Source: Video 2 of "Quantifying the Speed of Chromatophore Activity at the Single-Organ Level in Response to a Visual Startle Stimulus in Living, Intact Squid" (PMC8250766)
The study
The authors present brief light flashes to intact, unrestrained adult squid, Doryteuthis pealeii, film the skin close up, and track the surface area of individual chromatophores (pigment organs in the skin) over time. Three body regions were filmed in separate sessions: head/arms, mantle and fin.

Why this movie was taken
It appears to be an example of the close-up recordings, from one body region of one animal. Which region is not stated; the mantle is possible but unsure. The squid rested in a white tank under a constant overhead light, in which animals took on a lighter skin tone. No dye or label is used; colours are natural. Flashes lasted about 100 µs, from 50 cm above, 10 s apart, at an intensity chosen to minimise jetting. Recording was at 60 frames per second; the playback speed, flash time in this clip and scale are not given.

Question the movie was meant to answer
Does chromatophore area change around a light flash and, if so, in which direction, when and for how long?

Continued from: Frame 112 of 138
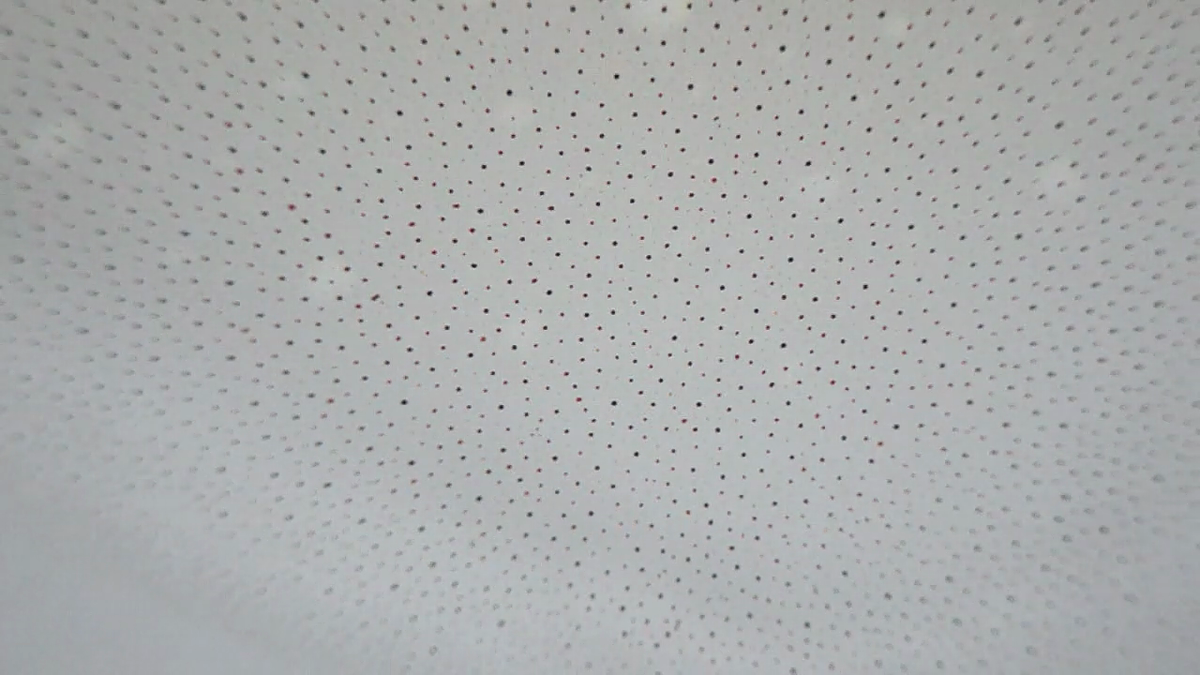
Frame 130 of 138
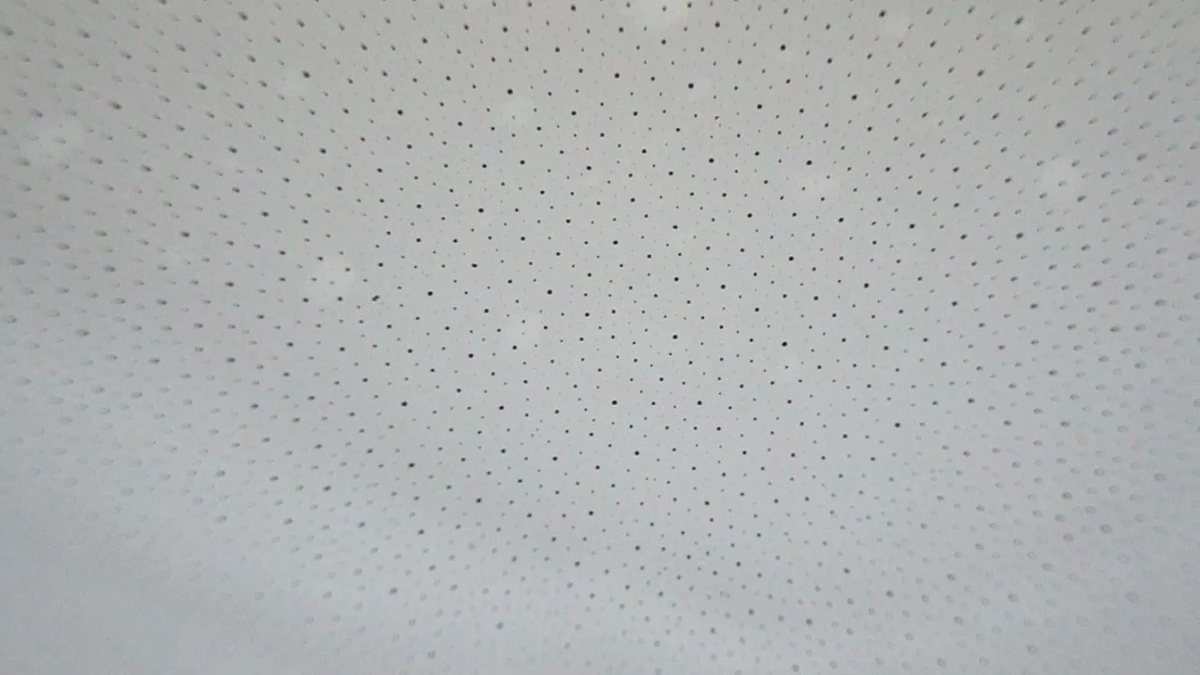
The chromatophores go through a slow tail of retraction, and the skin again resembles its pale resting pattern. Red organs that still rivalled many dark ones in size shrink in place to faint specks, mostly early in the interval, while the larger dark organs shrink less and stand out again.

This fading tail probably reflects the last radial muscle tension leaving the sacs as elastic recoil brings them toward rest. The red organs' extra spread, taken as a share of their own peak, has largely vanished by the end, as later relaxation of that class would predict. The dark sacs stand out mainly because their resting size is larger. The bare skin lightens only slightly, too little to explain so selective a change.

If the playback estimate holds, the skin is now roughly 240–320 ms past the pulse, with no second expansion. A typical sac has given back about 95% of its expansion but remains somewhat larger than before the flash, so no undershoot has appeared.

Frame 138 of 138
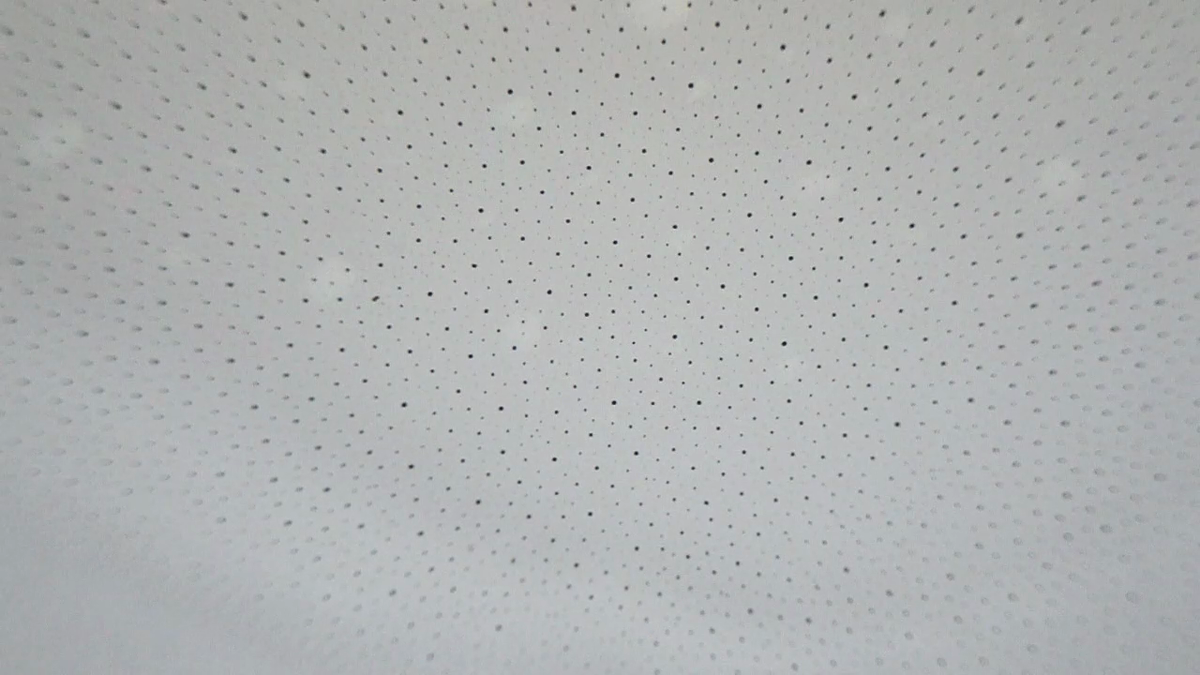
The chromatophores are now almost at rest. The dark and small organs stay compact, and they shrink by only a few per cent over this interval, so the slow tail of retraction has nearly levelled off. It has not returned quite to its start: about 96% of the expansion is gone, yet most sacs still cast a somewhat larger pigment shadow than before the flash. A little radial muscle tone, or slow final recoil of the sac, probably remains. No group re-expands, which argues against sustained or repeated motor firing up to this point, roughly 265–355 ms after the pulse if the playback estimate holds.

For this patch, then, the flash was followed by one near-synchronous expansion after a delay, then a somewhat slower retraction with a long tail, delayed in the red organs. That fits a brief burst in the chromatophore motor neurons, perhaps a startle-like reflex through the eyes, though this trial can't separate that route from skin opsins. The clip ends with sacs above their starting size, so it shows no undershoot. It also ends well before another flash would be due, so repeatability needs further trials.

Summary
Squid skin changes tone through chromatophores, elastic pigment sacs that radial muscles pull open and that recoil when the muscles relax. In cephalopods generally, brain motor neurons drive these muscles. Here the sacs stayed retracted through frame 52, so muscle tone was probably low. The flash appears at frame 53, with its exposure split by the rolling shutter until about frame 64. Sacs were still compact under even exposure at frame 65 and through frame 75. Between frames 76 and 83 they began expanding nearly together across the patch, continued through frame 87, and peaked at about frames 90–94. They then retracted somewhat more slowly than they had opened: a little over half the expansion was gone by frame 102, about seven eighths by 112 and about 96% by 138. Most sacs were then still slightly larger than before the flash.

The flash steps four file frames at a time, so playback is probably slowed about four-fold. Visible onset then came about 60–90 ms after the pulse, peak at 110–170 ms, and near-baseline by 240–320 ms. A brief motor burst, probably a reflex through the eyes, fits best; skin opsins remain possible.

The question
Yes: chromatophore area visibly changed after the flash, by expansion. Frames 1–52 show the quiet baseline, and frame 65 shows no expansion once exposure had recovered. Frames 76–87 show expansion, 88–112 the peak and most of the retraction, and 113–138 the slow return. Visible expansion therefore lasted roughly 40–50 file frames, perhaps 150–200 ms.

The movie answers direction clearly for this patch and trial, but timing only partly, because playback speed is inferred and frames are blended. A small retraction before expansion can't be judged, since overexposure hides sac margins in frames 53–64. No undershoot appears afterwards: sacs end above their starting size, though the clip stops before full recovery. Causation and regional differences need repeated trials.

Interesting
1. The darkest resting sacs did not expand most. Moderately dark ones grew more and drew level by frame 83, while the faintest grew least, although all followed nearly the same time course. Motor recruitment, muscle strength, maturity or pigment class could set this gain. I am fairly sure of the difference, unsure of its cause. Track individual areas over repeated flashes, then stimulate chromatophore nerves at graded strengths.

2. Red organs relaxed later. Red sacs matched to dark ones for resting and peak size fell to half about four file frames later, perhaps 15–20 ms, and the gap closed by frame 130. Slower muscle relaxation or longer firing could explain this; a greater expansion range alone does not. The delay is fairly sure in this trial, its cause unknown. Compare single-shock twitches of red and dark organs in excised skin.

3. The patch opened without a wave: most sacs began within about three file frames of each other, with no spatial gradient, although some tiny sacs barely changed. This suggests near-synchronous motor firing with some organs unrecruited or immature. I am fairly sure there was no slow wave, but blending could hide a fast one. Use high-speed video at varied flash intensities, and test denervated skin to separate eye-driven from local responses.

